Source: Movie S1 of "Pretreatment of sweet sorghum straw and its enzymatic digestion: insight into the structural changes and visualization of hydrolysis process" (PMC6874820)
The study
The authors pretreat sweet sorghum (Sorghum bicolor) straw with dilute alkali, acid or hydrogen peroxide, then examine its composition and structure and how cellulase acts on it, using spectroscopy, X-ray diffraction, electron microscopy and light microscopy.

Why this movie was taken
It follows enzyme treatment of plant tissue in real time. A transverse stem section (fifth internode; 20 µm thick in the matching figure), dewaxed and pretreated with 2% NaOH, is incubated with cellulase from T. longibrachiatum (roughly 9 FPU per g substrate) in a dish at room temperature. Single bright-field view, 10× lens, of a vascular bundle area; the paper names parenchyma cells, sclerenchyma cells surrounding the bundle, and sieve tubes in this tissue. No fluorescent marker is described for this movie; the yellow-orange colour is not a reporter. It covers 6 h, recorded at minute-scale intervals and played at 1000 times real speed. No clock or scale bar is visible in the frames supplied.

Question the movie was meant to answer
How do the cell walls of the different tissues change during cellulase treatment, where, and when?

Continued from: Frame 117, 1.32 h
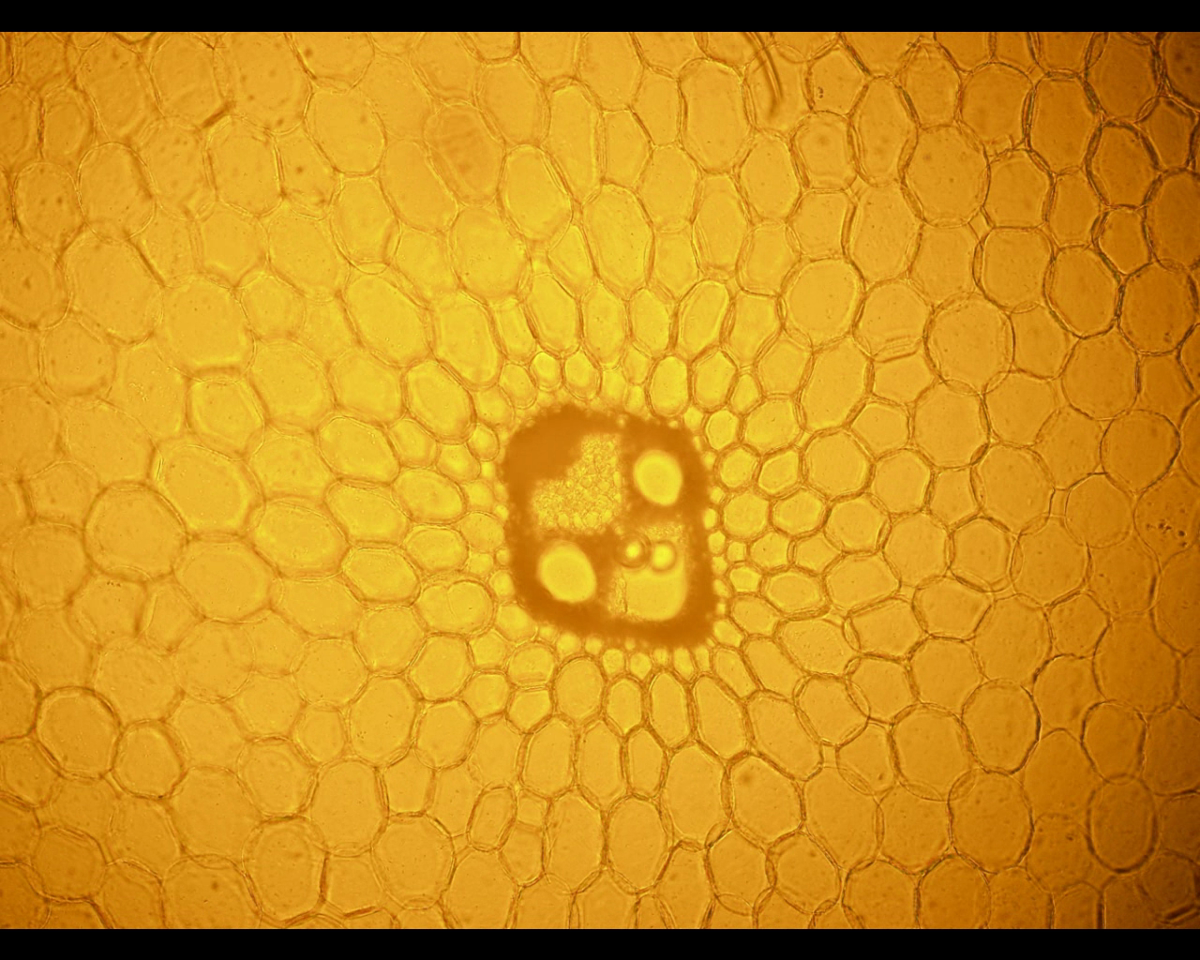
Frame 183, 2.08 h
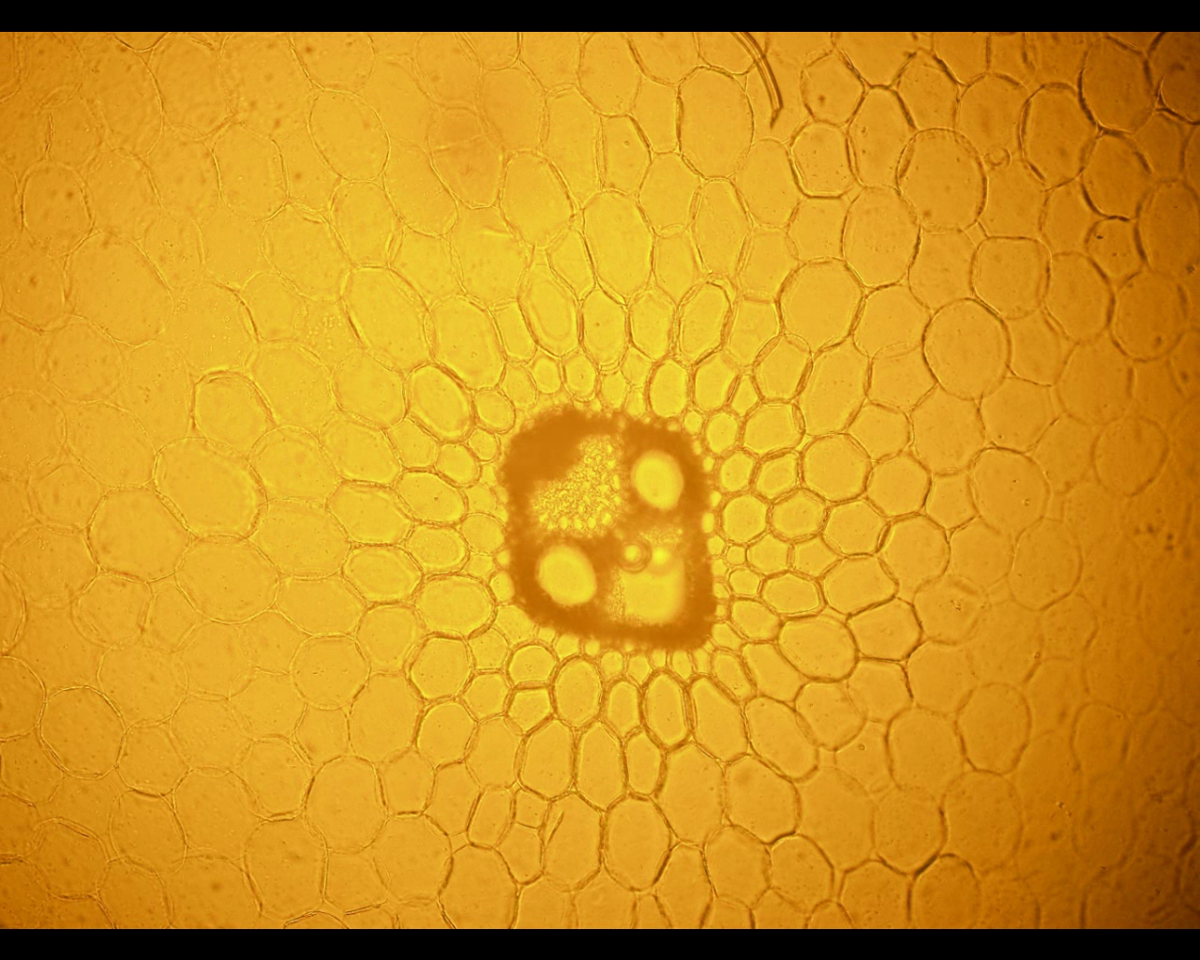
The parenchyma is now probably losing wall material, fastest in its outer cells. Outer walls thin and pale on both flanks of the bundle, most clearly after about 1.6 h; by 2.08 h those toward the protoxylem keep about two thirds of their early contrast and those on the phloem-side flank about one third, many as faint, interrupted lines. Previously much of the fading went with sharper vessel rims; here it goes on while those rims and the ringed xylem elements soften or hold, so a single shift in focus explains it poorly.

The smaller cells beside the bundle stay darker, but their walls are thinning too, from broad doubled bands toward narrower lines, with roughly two thirds to four fifths of the early contrast left. They are therefore losing wall more slowly, not waiting untouched, perhaps because their walls are denser or retain more lignin. A domed section could still carry the outer tissue out of focus, so recovery of these walls would argue against digestion.

Faint walls are not proven breaches: most cells keep traceable outlines and neighbours, and no cell collapses. The phloem again resolves into separate bright lumens, and the sclerenchyma sheath and both metaxylem vessels persist.

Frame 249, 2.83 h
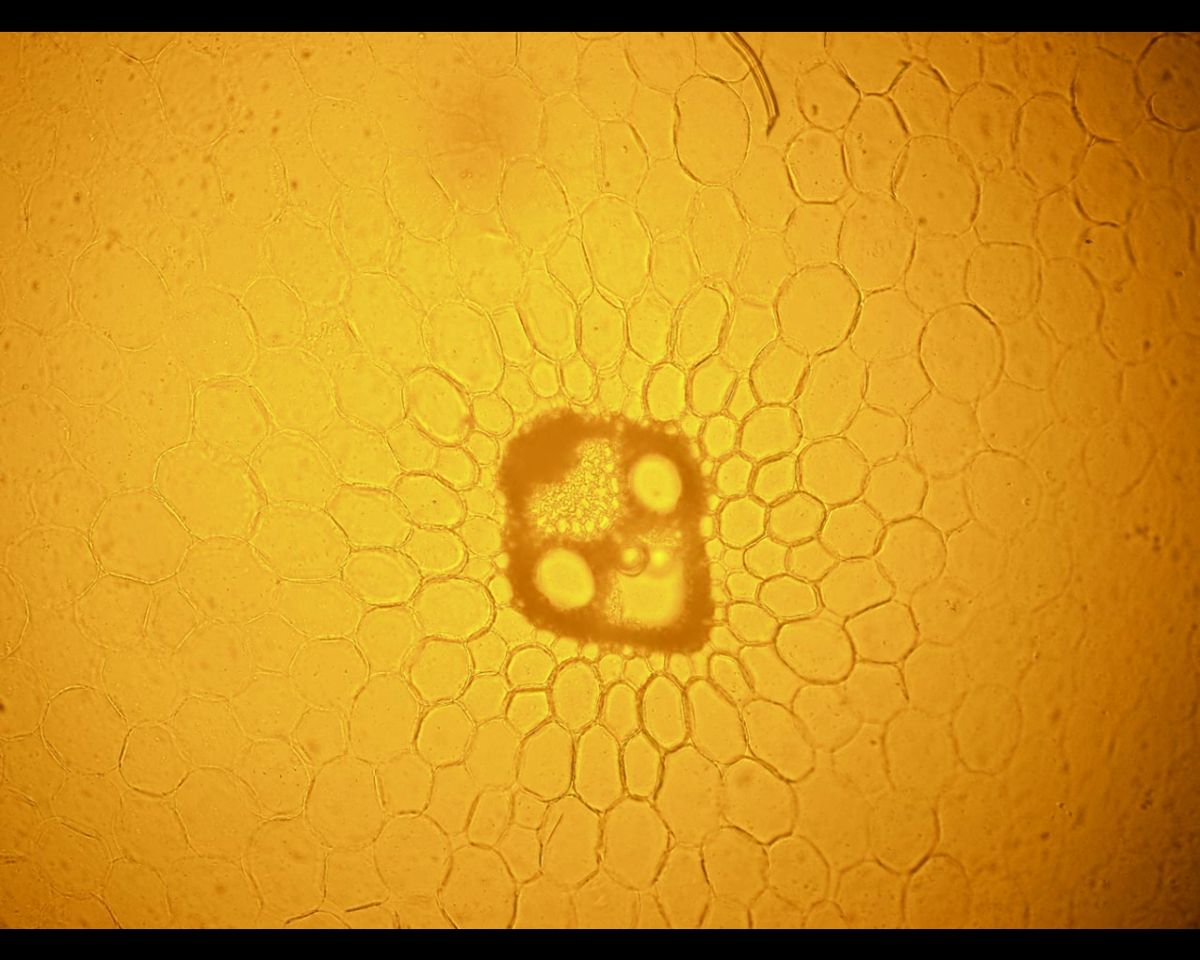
The outer parenchyma keeps losing contrast, and the recovery that would have argued against digestion does not come in these 45 minutes. The fading reaches cells that were still crisp: walls far from the bundle on the protoxylem side drop from about two thirds to under half of their early contrast and become pale or interrupted lines. The vessel rims and ringed xylem elements barely change focus meanwhile, so slow wall erosion becomes more likely.

Cellulase is probably stripping successive microfibril layers from the thin outer walls. The smaller cells around the bundle still show the darkest walls, but these are now mostly narrow lines rather than broad doubled bands, so they follow the same course more slowly. Denser or more lignified inner walls would give this gradient.

The tissue is also drawing in: outer parenchyma sits about 2–3% closer to the bundle than at the start, on all sides, while the two metaxylem vessels keep their spacing. Thinner walls take up less room, and weakened walls may release the swelling left by alkali, so this fits wall loss, although doming could add to it.

Most cells keep traceable outlines, and none collapses or detaches. The phloem lumens, sclerenchyma sheath and metaxylem vessels persist unchanged.

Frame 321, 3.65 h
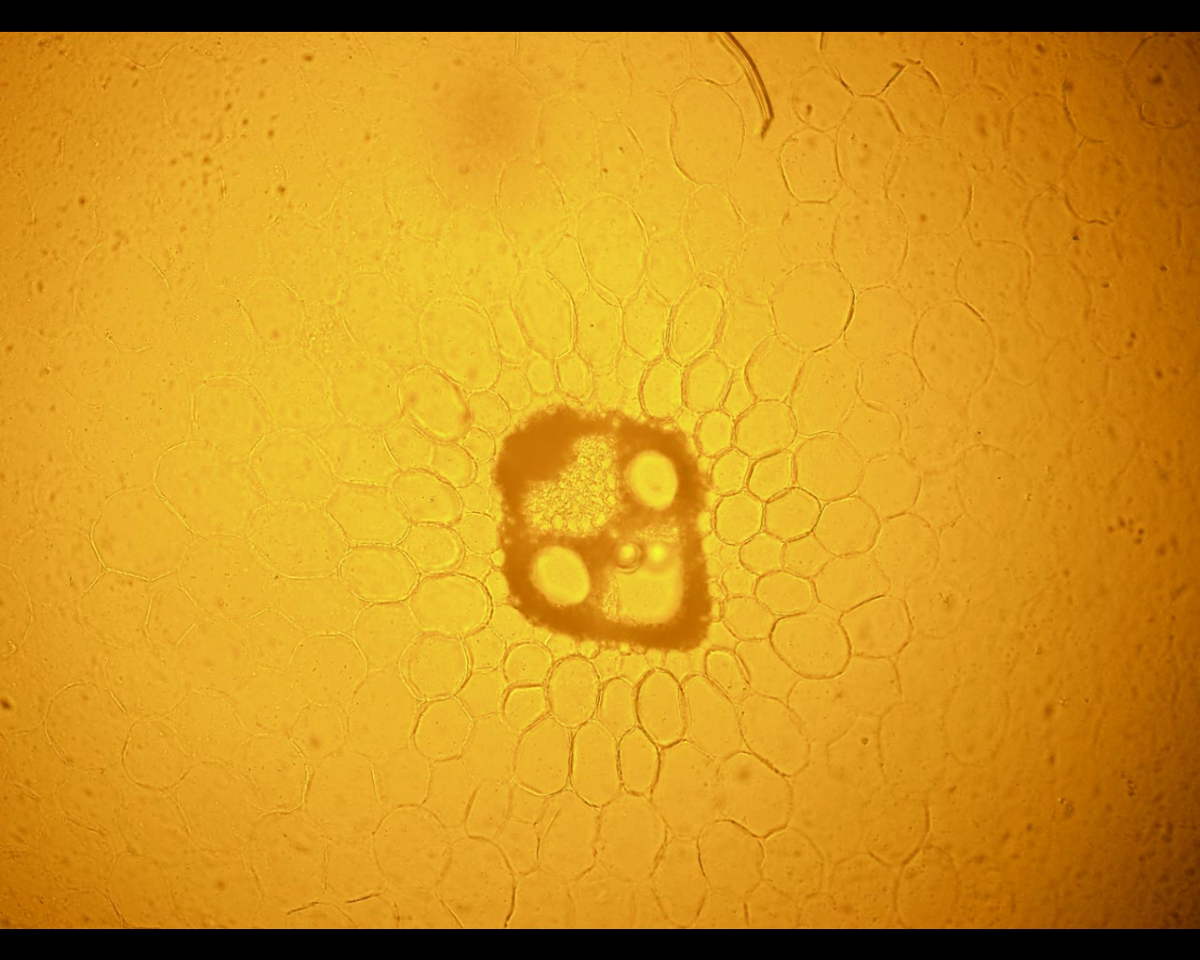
Wall loss now speeds up in the smaller cells around the bundle. Their walls, already narrower than at the start, change little until about 3.2 h and then fall to roughly half of their early contrast or less by 3.65 h, while many outer walls survive only as faint arcs. The inner cells therefore lag behind the outer ones rather than resist, as expected if denser walls merely slow cellulase entry and microfibril erosion.

The whole parenchyma keeps drawing toward the bundle: its outer cells are now about 4% closer than at the start, and the metaxylem vessels still keep their spacing. Walls that occupy less room, or release of alkali swelling, could both cause this, and some doming may contribute. The vessel rims and ringed elements hold their focus, which makes a focus shift of the whole section a poor explanation.

Traceable cells keep their neighbours while their corners soften into smoother outlines, so erosion precedes any visible collapse. The sclerenchyma and metaxylem persist, probably shielded by thickness and residual lignin. The phloem mesh keeps its extent but begins to lose contrast after about 3.2 h, so its sieve-tube walls may be starting to erode too.

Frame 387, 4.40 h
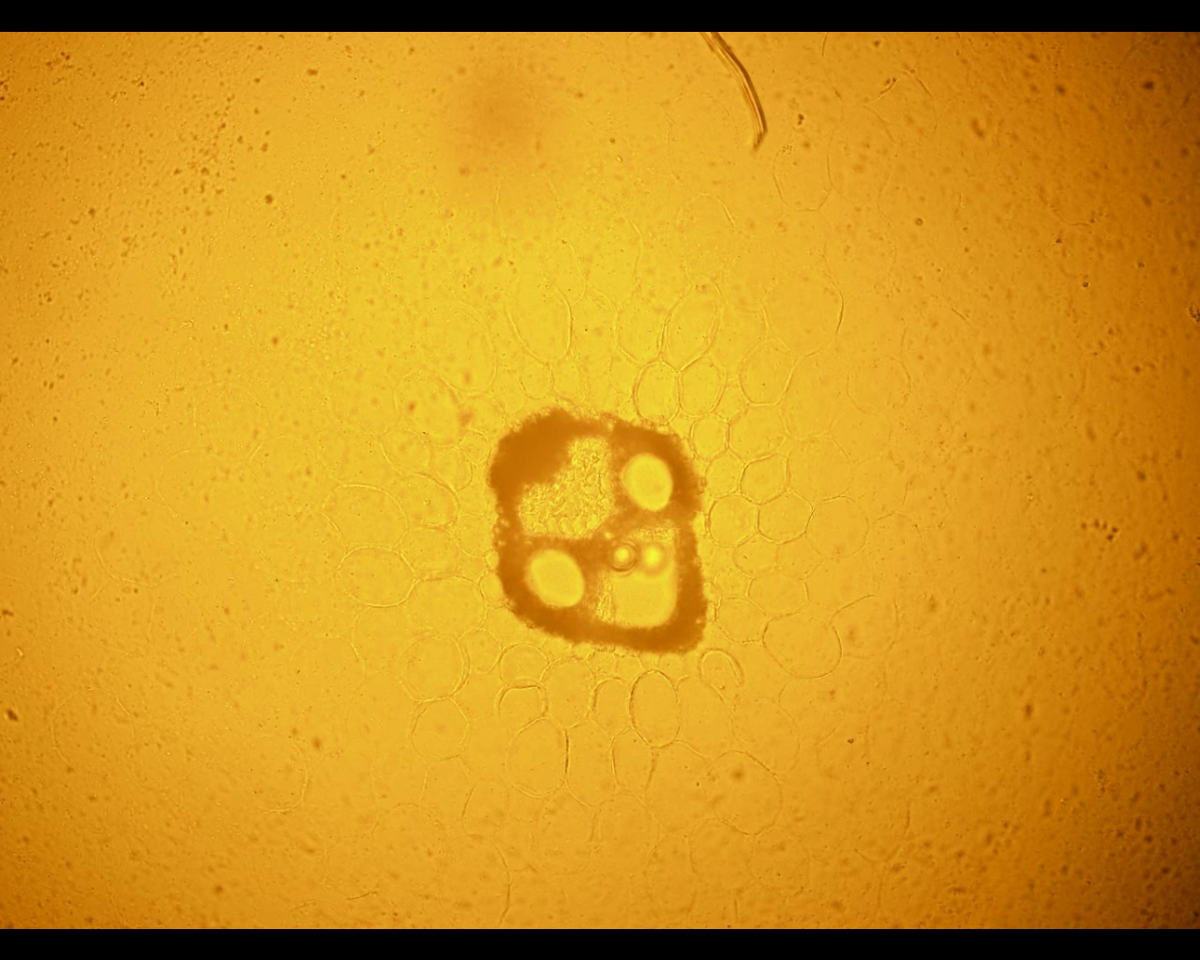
The parenchyma is now losing its walls on a large scale. Outlines fade steadily through these 45 minutes: most outer cells disappear from view, and the smaller cells around the bundle shrink to thin, pale lines. The last dark stretches are mostly shared walls near the protoxylem pole, perhaps because they are thicker or less accessible. Even the row of tiny cells bordering the sheath loses its bright, beaded outline.

Doming now explains this less well, since fading reaches cells right beside the bundle, walls thin rather than broaden into blur, and the metaxylem rims and ringed elements stay about equally sharp. Cellulase has probably removed enough glucan that the remaining hydrated wall barely refracts light, so invisible cells need not be fully dissolved. Remaining cells keep their neighbours, but their outlines round off and the outer tissue has drawn 5–6% closer to the bundle by 4.2 h, so the network is slackening as it erodes, without visible collapse.

The metaxylem vessels and most of the sclerenchyma sheath persist, probably protected by thickness and residual lignin. The sheath is no longer quite whole, however: from about 4.2 h it narrows to a pale notch between one metaxylem vessel and the protoxylem side, where it is thinnest. The phloem mesh keeps its extent but loses contrast steadily, so its sieve-tube walls are probably eroding.

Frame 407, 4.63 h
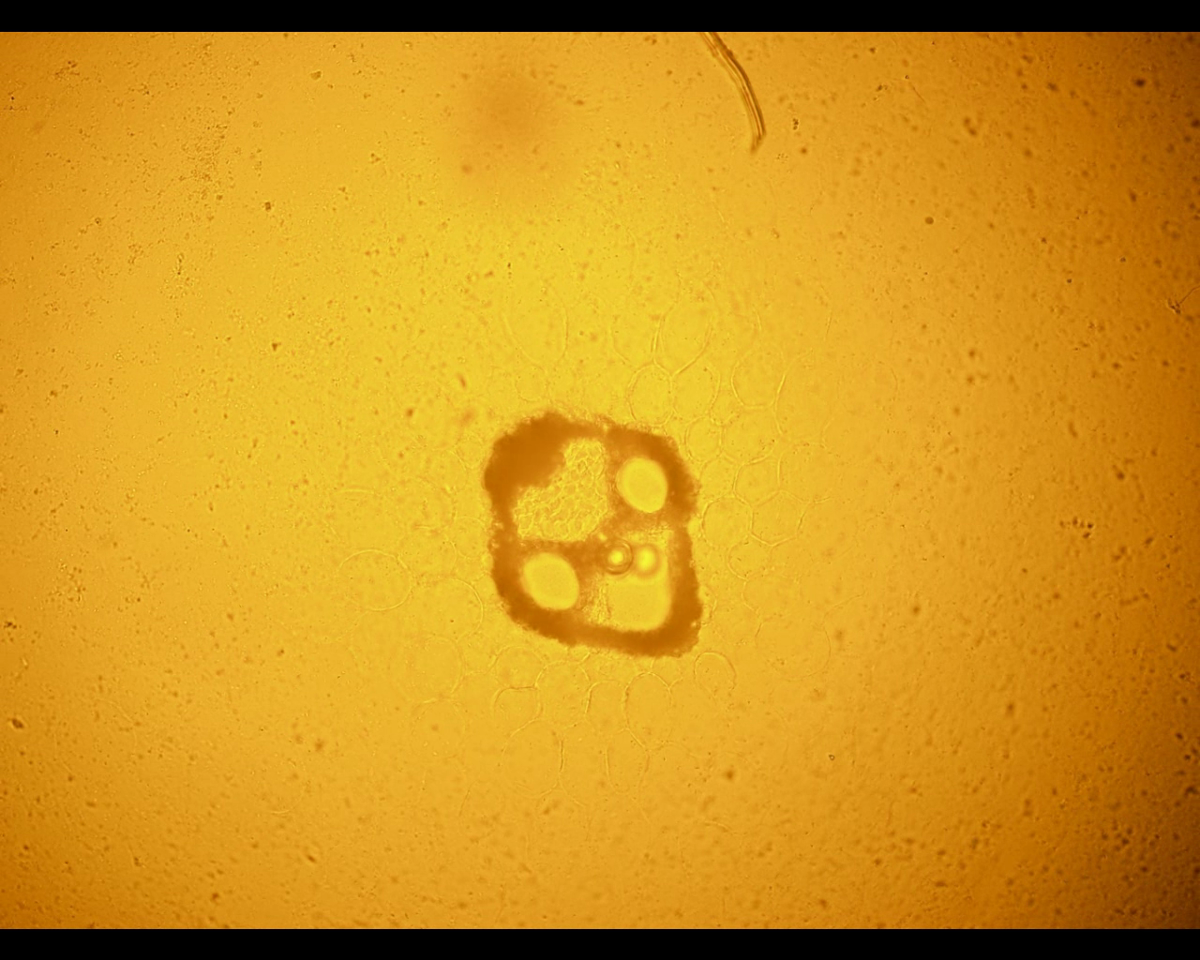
The parenchyma is approaching the end of its visible breakdown. Within these 14 minutes the last dark walls near the protoxylem pole shrink to pale, broken arcs, with the largest drop by 4.45 h, and much of the outer network can hardly be traced. Cellulase has probably worn these walls down to thin, hydrated remnants, so the loss of a little more glucan is enough to erase their contrast. The late survivors were therefore delayed rather than resistant.

The phloem follows the same course. Its dark, grainy mesh becomes a net of thin, pale lines around wider-looking lumens and keeps losing contrast, to roughly half of what it had at about 3.2 h, although the ringed xylem elements stay at least as sharp. That makes thinning of the sieve-tube and companion-cell walls more likely than a focus effect.

Traceable cells beside the bundle keep their neighbours and mostly drift with it, so remnants still join them and nothing visibly collapses. The sclerenchyma sheath stays dark but its margin grows ragged, and the notch beside one metaxylem vessel stays open. Residual lignin and thickness probably slow enzyme access to the rest.

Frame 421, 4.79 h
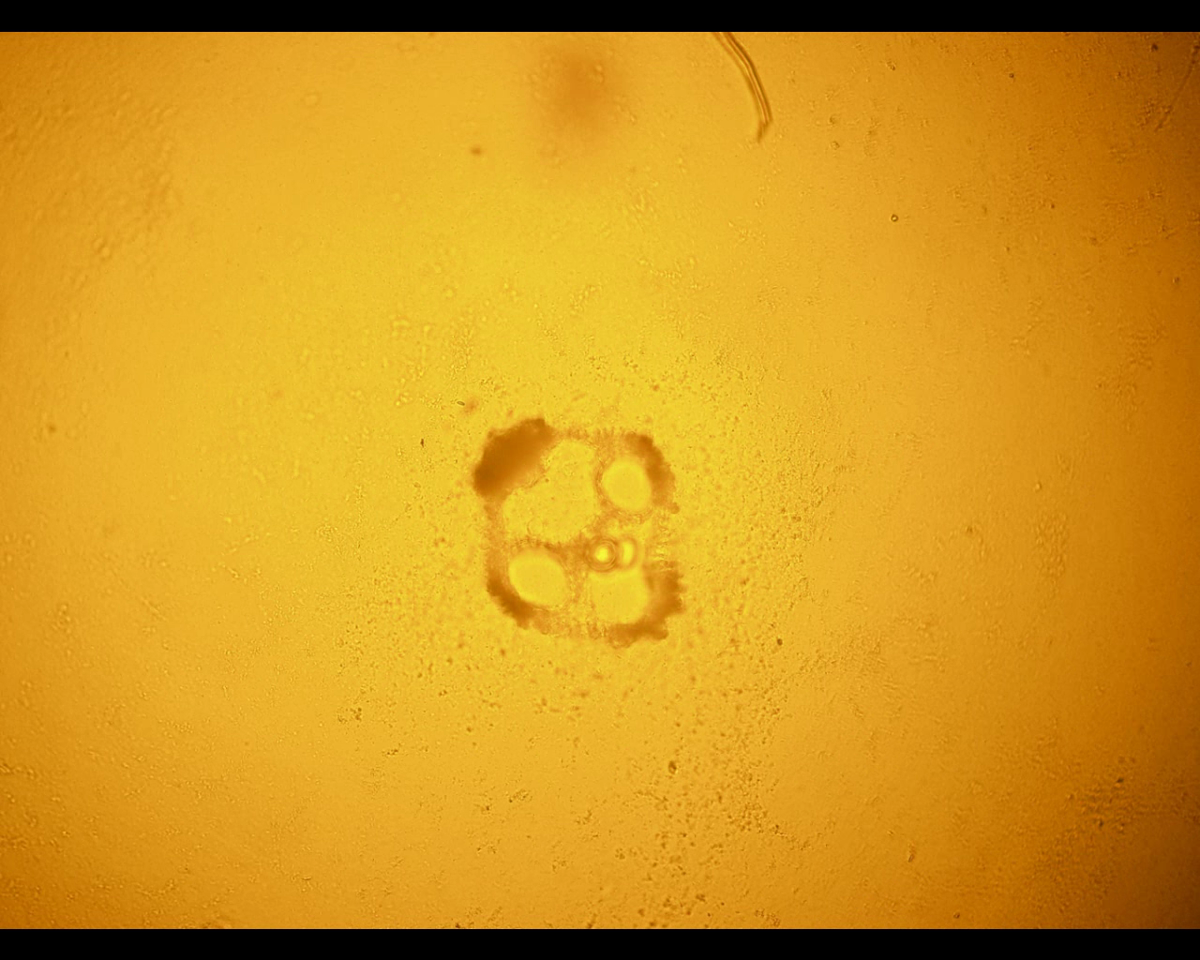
The tissue passes two sudden steps here, and the second strikes the bundle itself. Up to 4.62 h faint parenchyma outlines and a pale phloem net are still traceable; the next view, about 3 minutes later, shows neither, over the whole field at once. Walls that had been thinning for hours would hardly finish dissolving everywhere in 3 minutes. The ringed xylem elements and a carpet of small particles sharpen at the same moment, so the step is probably partly refocusing away from ghost walls that already refracted very little, or loss of the weakened network as a sheet.

By 4.79 h the sclerenchyma has changed as abruptly: its dark ring pales into ragged, striated stretches and only about 40% of its dark area remains, mainly the thick phloem cap and patches beside the vessels. It began ragged and notched, so cellulase has probably weakened its thinner parts past a threshold. The striations may be fibre walls separating, or fibres tipping sideways once parenchyma support failed; trapped air leaving fibre lumens is also possible. The metaxylem vessels keep their shape and nearly their spacing, probably held by more lignified walls.

The sieve-tube area is almost featureless, which fits its earlier fading, but with the focus change it is not proof of complete digestion. Grains around the bundle may be wall debris, or particles brought into focus.

